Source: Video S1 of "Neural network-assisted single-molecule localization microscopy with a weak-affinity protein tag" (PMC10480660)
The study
The authors combine a HaloTag7 protein tag and fluorogenic ligands that bind it reversibly (xHTLs) with a neural network, DeepSTORM, which predicts super-resolution images from dense, overlapping single-molecule signals. They test this in fixed and living human U-2 OS cells.

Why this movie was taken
It is the live-cell test. A living U-2 OS cell expresses CalR-HaloTag7-KDEL, a marker of the endoplasmic reticulum (ER), labelled with the ligand JF635-S5. The single grey panel shows predicted fluorophore positions, not a raw camera image; brighter means more localizations. Raw frames were 50 ms each (HILO illumination, 37°C). Each image is built from 400 raw frames (about 20 s of data), and the window moves 20 raw frames (1 s) per image. Each image is normalized separately, filtered and smoothed, so brightness cannot be compared strictly over time. The printed clock runs from 00:00:00 to 09:59:00, read here as minutes:seconds because 600 images at 1 s make about 10 min. Scale bar 2 µm.

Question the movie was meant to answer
What does the labelled ER look like over several minutes in a living cell, does its structure change, and how does the signal behave over the recording?

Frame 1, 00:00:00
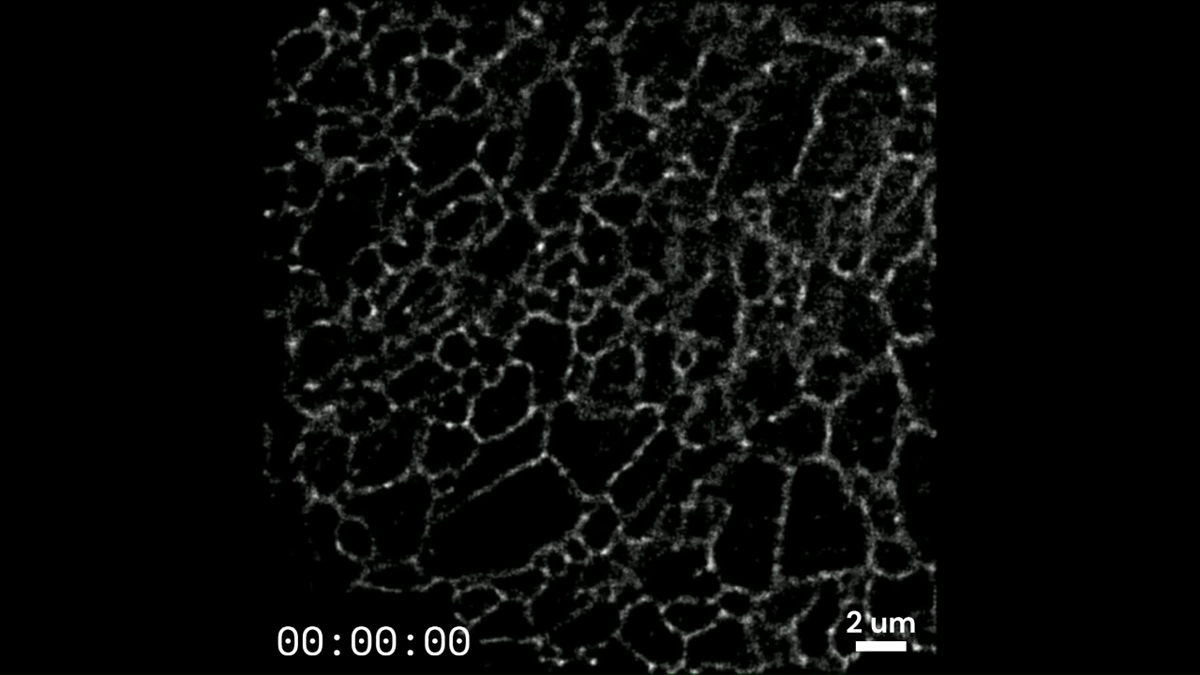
The endoplasmic reticulum (ER) of this living U-2 OS cell is spread as a continuous membrane network whose lumen holds the KDEL-retained HaloTag7 marker. In animal cells generally, reticulon and REEP proteins curve the membrane into tubules and atlastin fuses them at three-way junctions. Motors and growing microtubule tips pull out new tubules, while other tubules slide, merge or retract. JF635-S5 binds the tag reversibly, so fresh dye can replace bleached dye. The experiment asks whether that exchange sustains the signal for ten minutes while the network remodels.

At the start, the ER is an intact, mostly tubular mesh. Thin tubules meet largely at three-way junctions and enclose polygons from about 1 µm rings to openings several micrometres long, with no sign of the fragmentation into vesicles seen in stressed ER. The emptier lower-left corner probably lies beyond the cell edge. Toward the upper right, in the close-up, tubules run long and roughly parallel, with diffuse localizations between them. This could be flattened ER sheets, a thicker region of the cell, or tubules that moved during the 20 s of data behind this image; a single frame cannot separate these. For the same reason, the sharpest tubules are probably those that stayed nearly still, and apparent breaks may only be sparse sampling.

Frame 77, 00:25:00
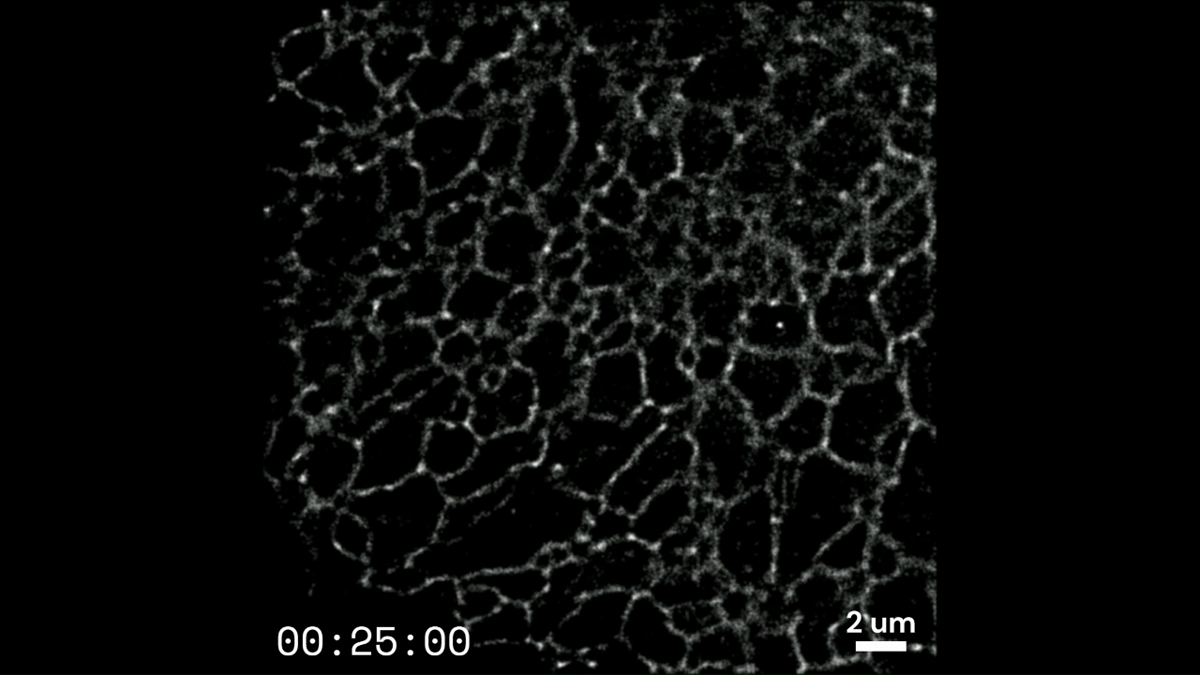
The ER is remodelling its mesh link by link while staying one continuous network. The two images share no raw data, so the new layout is real. In the large opening at lower right, a diagonal tubule appears faintly by about 13 s and sharpens, cutting off a triangular polygon; it was probably pulled out, or slid in, along a microtubule and then fused at both ends. Above it, a stub with a free end becomes part of a closed polygon. Links are also lost: in the lower left, one arm of a three-way junction has detached and ends in a bright tip, merging two openings.

Faint parallel lines beside the long vertical tubule are probably one tubule caught at successive positions within the 20 s window. Right of centre, diffuse signal has resolved into polygons, favouring moving tubules over stable sheets there. The isolated bright spot is fixed, perhaps stuck dye. Localizations still trace the network densely, consistent with dye exchange.

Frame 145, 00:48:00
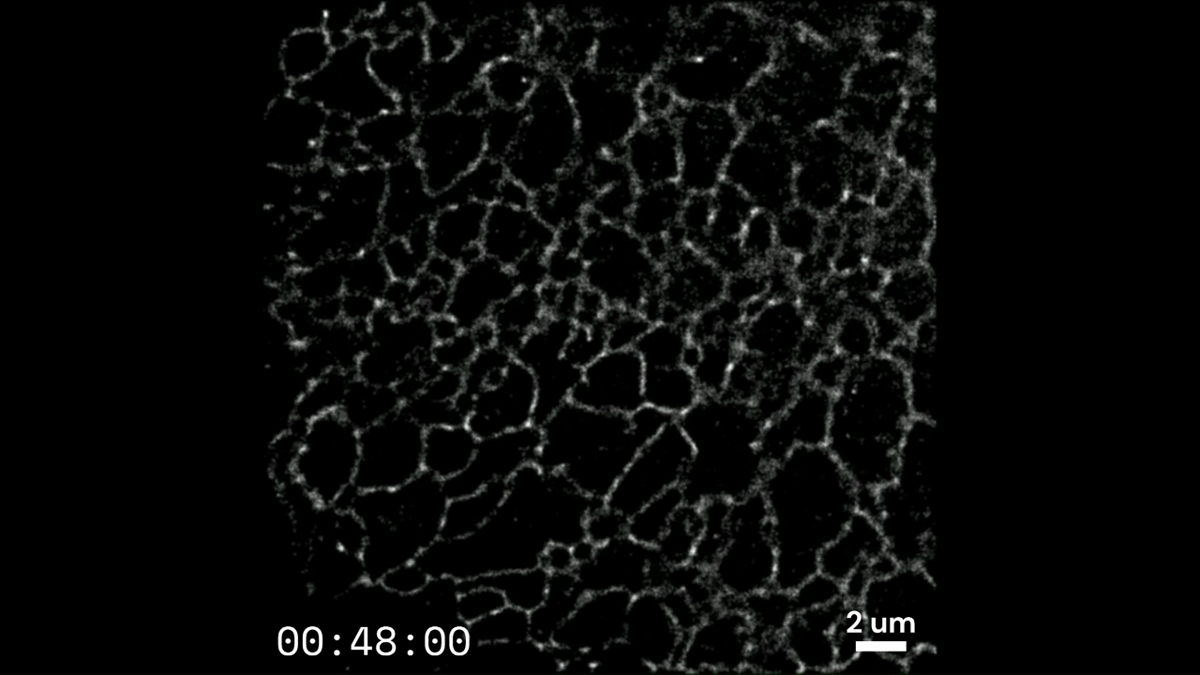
The ER is turning over its links unevenly: the lower-left mesh largely holds its layout, while the crowded region toward the upper right reorganizes and an elongated loop at upper left loses one wall. In the crowded region, the polygon around the isolated spot loses its lower wall and most of its right wall, so neighbouring openings rearrange into larger, rounder ones. Just above, a hairpin-shaped tubule appears by about 37 s and sharpens amid what was diffuse signal, again favouring shifting tubules over stable sheets. Near the centre, a tubule now ends as a free stub beside a cleared opening, probably because it detached from a junction and retracted.

The long vertical tubule's parallel traces have merged into one bowed wall, as expected if it moved and then settled, probably under membrane tension. The 20 s window blurs the timing, so actual breaks may be quicker than these gradual fades.

The isolated spot is gone by 37 s, so it was only briefly stationary; a stuck dye that bleached or unbound would fit.

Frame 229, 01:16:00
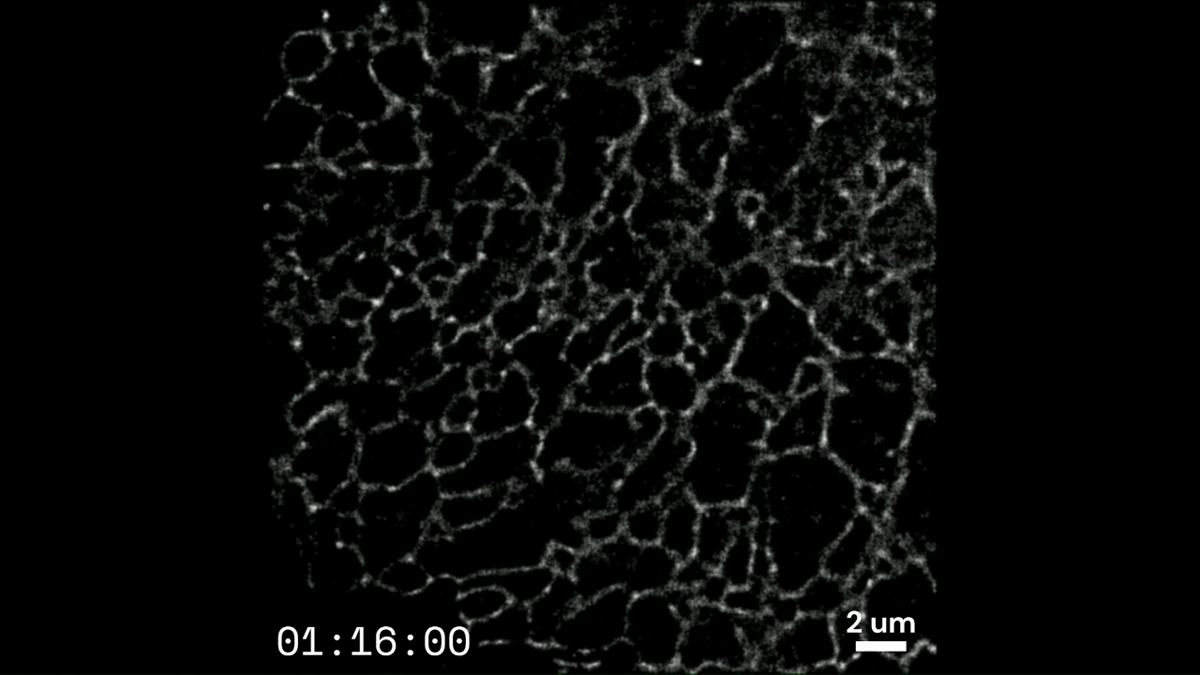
The ER is still exchanging links within a connected network, and the crowded region on the right is now resolving into sharply walled polygons. There, a small opening ringed by diffuse signal grows into a large kite-shaped one. A straight diagonal tubule forms its right wall by about 1:07, consistent with tubules pulled taut between junctions. Just above, the hairpin shortens to a stub by about 0:58, then by about 1:07 a ring under 1 µm across takes its place and stays to 1:16. The hairpin may have curled and fused with itself, but the window hides the closing step.

A link is also gained near the centre. A long diagonal tubule whose upper end hung free at 0:48 meets the wall above by about 1:14 and stays attached, so fusion is plausible. Beside that contact, a short side stub of the same wall sharpens into a hook with a free tip. Below, short parallel tubules subdivide a formerly open polygon.

The left periphery also gives up links: a V-shaped wall disappears at upper left and the rounded polygon at lower left is reshaped late. Tubules remain densely traced, so labelling still supports the reconstruction.

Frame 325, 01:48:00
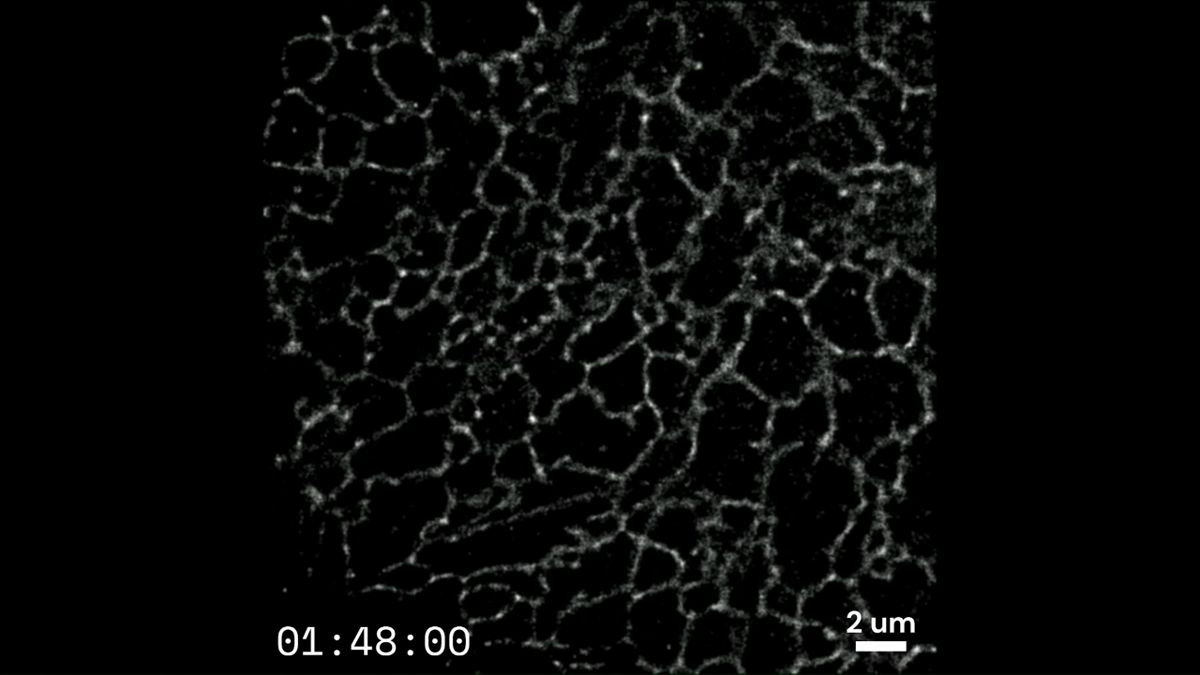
The ER keeps trading links within one connected network, and the diffuse zone on the right continues to settle into defined polygons. Two neighbouring openings sharpen there by about 1:32. The triangular opening beside them is then lost as its walls rearrange, leaving two larger polygons with a shared wall. The small ring above, noted as persisting, becomes triangular by 1:27 and has collapsed into a short rod by about 1:37. In other cells, membrane tension shrinks small ER loops until they vanish (PMC11494354), and that would fit here.

Near the centre, a wall that was blurred at 1:16 resolves into a curved tubule, and its right end meets the lower part of the newly attached diagonal tubule by about 1:24. That contact lasts, so fusion is likely, though contact alone would look the same. Its other end keeps a bright tip close to the neighbouring wall, so the large polygon there is outlined rather than clearly closed.

Late in the interval, a nearly straight tubule about 7 µm long appears across an opening at lower left. Microtubule-guided extension or sliding could explain it, but its growing tip is not resolved. The network remains well sampled, consistent with continued dye exchange.

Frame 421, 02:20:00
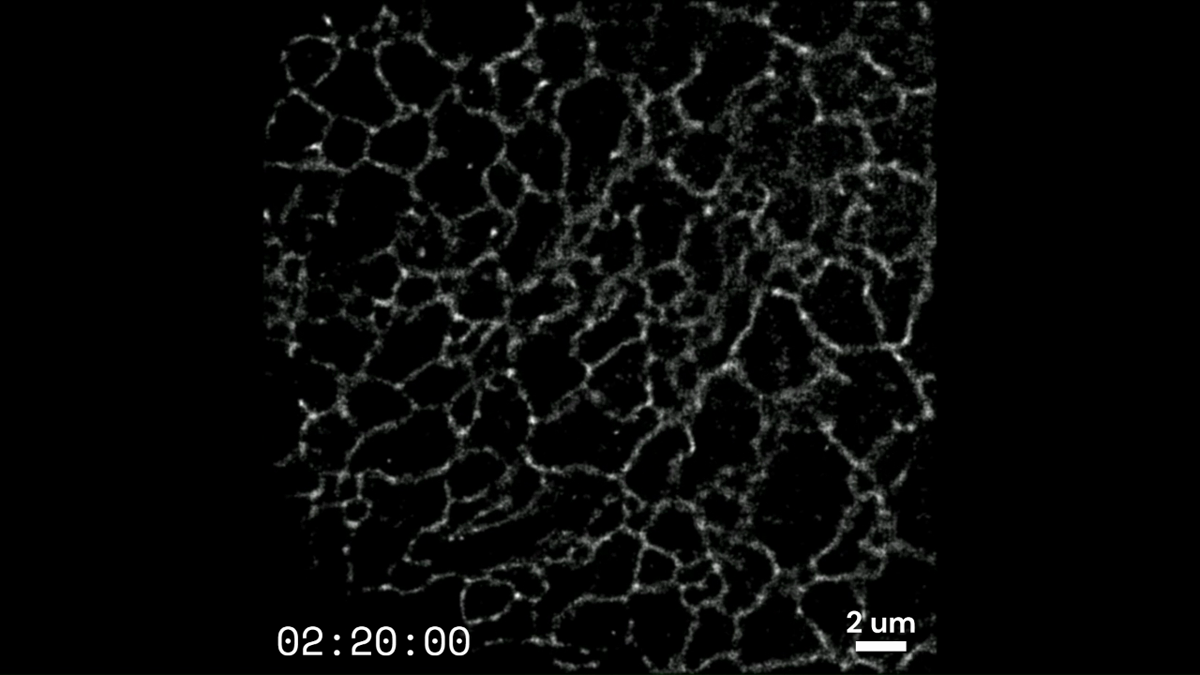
The ER is still breaking and rebuilding links, but the right side is not simply settling into sharp polygons, as earlier notes suggested. Beside the large polygon there, a long clear opening gains diagonal tubules by about 2:04 and then fills with diffuse signal. Below that polygon, a faint cross-link outlines a small four-sided opening by about 2:04, but the unit and its side walls blur by 2:20, probably as junctions slid or released. The polygon's left wall meanwhile straightens, consistent with tension between its junctions.

At lower left, the long straight tubule shortens from its far end between about 2:04 and 2:16. By 2:20 the remaining part has bent upward and reaches the wall above, so it lost the link across the opening and probably gained a nearer one instead of disappearing. A ring about 1 µm across forms nearby by 2:04 and persists.

Upper centre, a bottle-shaped opening clears as moving tubules settle into its walls, while the upper-left polygons largely hold. Near the right edge, localizations still fill a patch between tubules, so a small sheet remains possible there.

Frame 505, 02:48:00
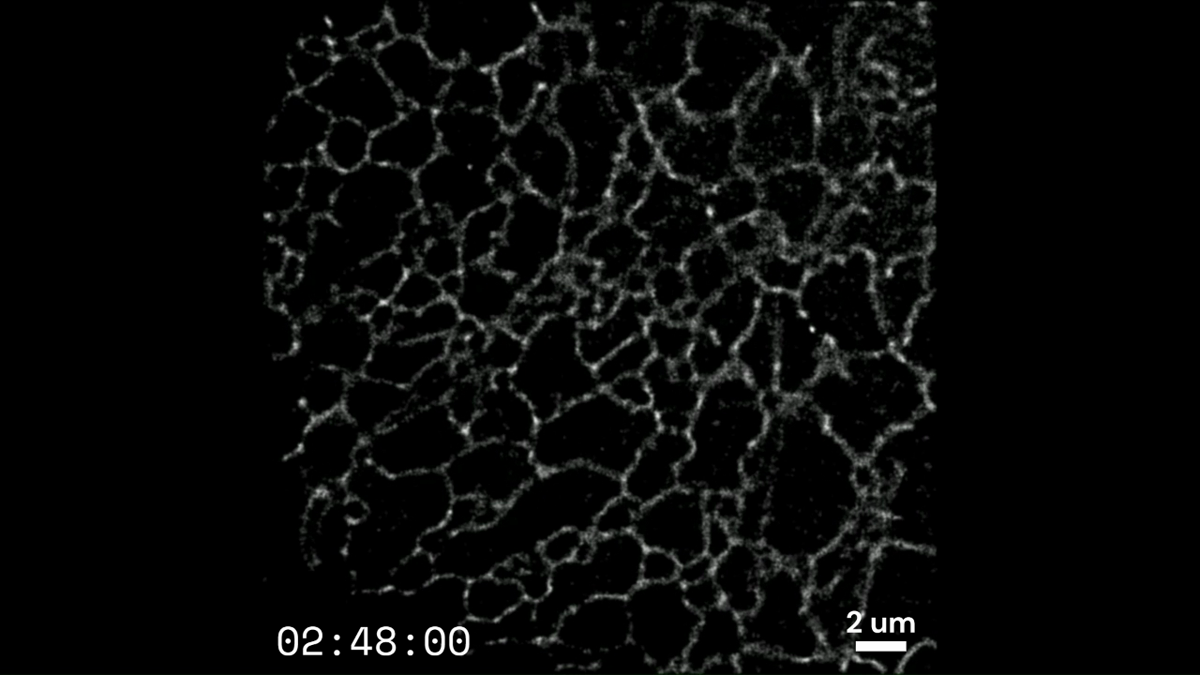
The ER is replacing one polygon wall with another on the right while staying connected around the change. A new tubule forms within a large polygon there: it is curved and close to the left wall at 2:34, and a straight, near-vertical divider by 2:48. Its upper junction seems to have slid along the rim, so the tubule probably straightened under tension.

The same polygon's right wall becomes beaded from about 2:29 and opens by 2:39-2:43, leaving two stubs and a bright spot in the gap. The right half now joins the neighbouring opening. Beading could mean the tubule narrowed unevenly before breaking, but patchy sampling could look similar. The spot may be leftover membrane or stuck dye.

Above, diffuse signal resolves into two polygons by 2:48, weakening the case for a lasting sheet there. At lower left, fine parallel tubules are lost or absorbed into the walls of one long opening, and a curved tubule appears at the periphery by 2:34 and persists.

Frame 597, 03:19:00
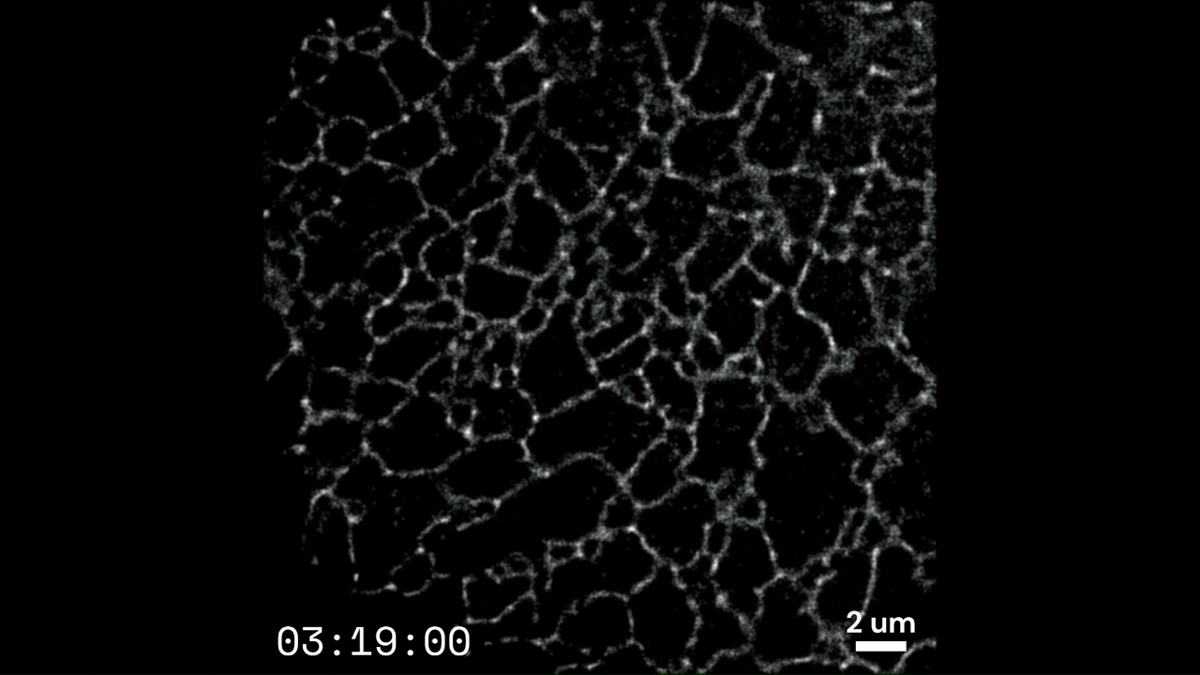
The ER is repairing and relocating links rather than losing connectivity. The gap in the right-hand polygon's wall is bridged by 3:03, with the restored wall bowed slightly outward. The tubule may have reconnected by fusion, but the gap lasted about as long as the 20 s window, so a moving or poorly sampled tubule could explain it; the earlier "opening" may not have been a true break. The bright spot stays put inside the restored wall and fades by 3:19, favouring stuck dye over membrane left behind.

Within the same polygon, the straight divider blurs from about 3:03 and has largely dispersed by 3:19. The old left wall ends in a bright free tip by about 3:05, then regains the rim through a short new link by 3:10-3:14, leaving the tip as a side stub. One curved wall then bounds that side. The divider may have slid into it or simply released; the window does not separate these.

Farther up, a long tubule now ends freely and a V-shaped pair sharpens. At lower left, the persistent ring blurs away beside a newly straightened tubule. The network remains densely sampled.

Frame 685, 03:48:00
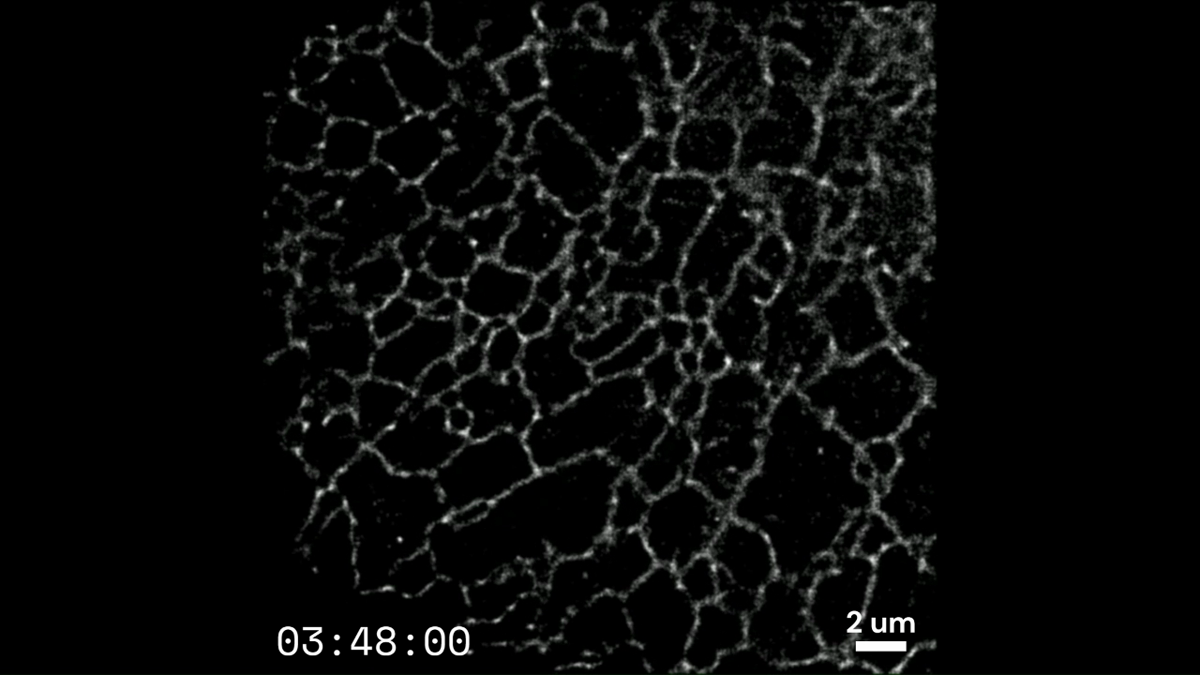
The ER is passing links from tubule to tubule on the right. There, the wall described earlier as restored holds until about 3:33, then blurs and opens below its upper junction by 3:43, leaving a stub and diffuse signal between former neighbouring polygons. Its second failure suggests a mobile or lightly anchored tubule, though reduced sampling could exaggerate the gap. Just left, a free-ended tubule extends into a curved wall by 3:43, closing a smaller polygon and probably replacing that support.

Below, the polygon's rounded base meets a neighbouring tubule by about 3:33 and becomes a sharp apex with straight arms, as expected if joining puts tubules under tension. To the left, a bent tubule straightens and reaches the rim above by 3:43, while a cluster of roughly 1 µm rings sharpens beside it.

Farther up, a narrow loop disperses by 3:43 and diffuse signal spreads, so the upper right remains dynamic. The left mesh largely holds, and dense tracing remains consistent with dye exchange.

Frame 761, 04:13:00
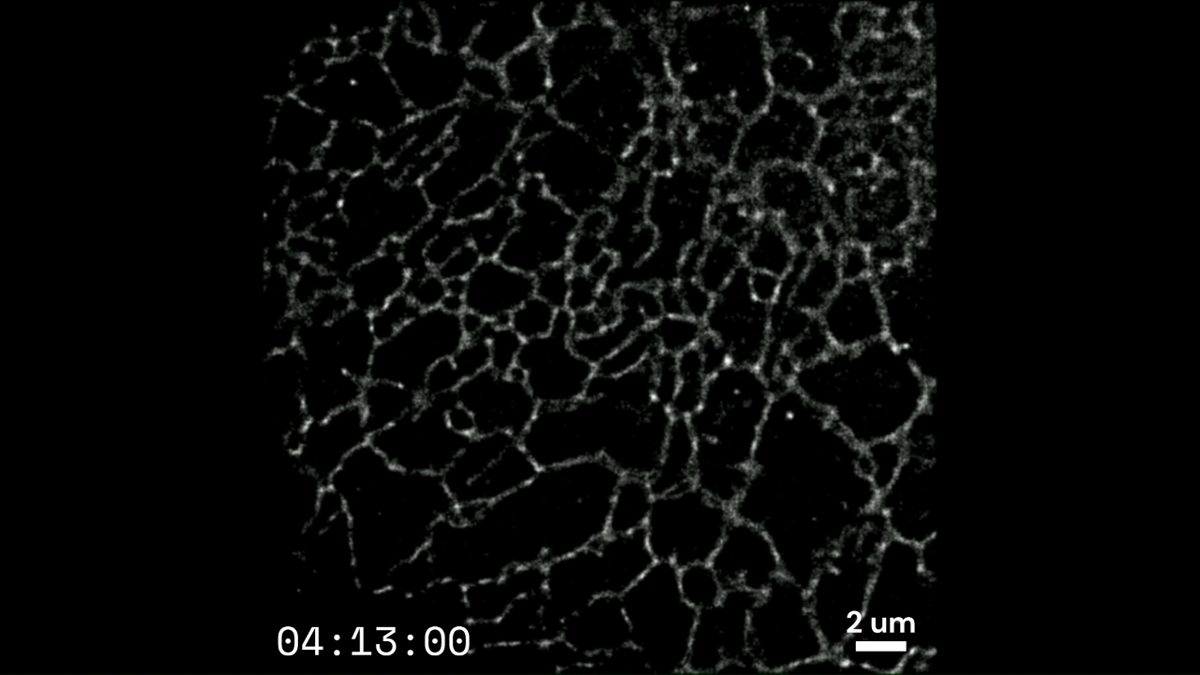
The ER is closing small loops and laying down new straight tubules on the right while nearby walls give way. There, a hook-shaped tubule swings its tip toward its own base, closes by about 3:56-4:00 and remains a ring roughly 1 µm across, so it probably fused with itself, though lasting contact would look the same. Beside it, near-vertical tubules emerge from diffuse signal by about 4:01 and sharpen, probably extending or sliding along microtubules.

Just left, a long diagonal wall bows and splits into separate segments by 4:13, and the horizontal wall above it breaks up late, joining neighbouring openings. Farther right, diffuse signal resolves into a rounded polygon about 2 µm across by 4:13. Above, the V-shaped pair loses its right arm by about 4:00, leaving a bright-tipped stub, and the opening beside it clears; both favour moving tubules over stable sheets. The left arm remains.

The left mesh no longer simply holds: an upper-left polygon loses its shape as thin parallel tubules, or successive positions of one, cross it from about 4:01. The network stays connected and densely sampled.

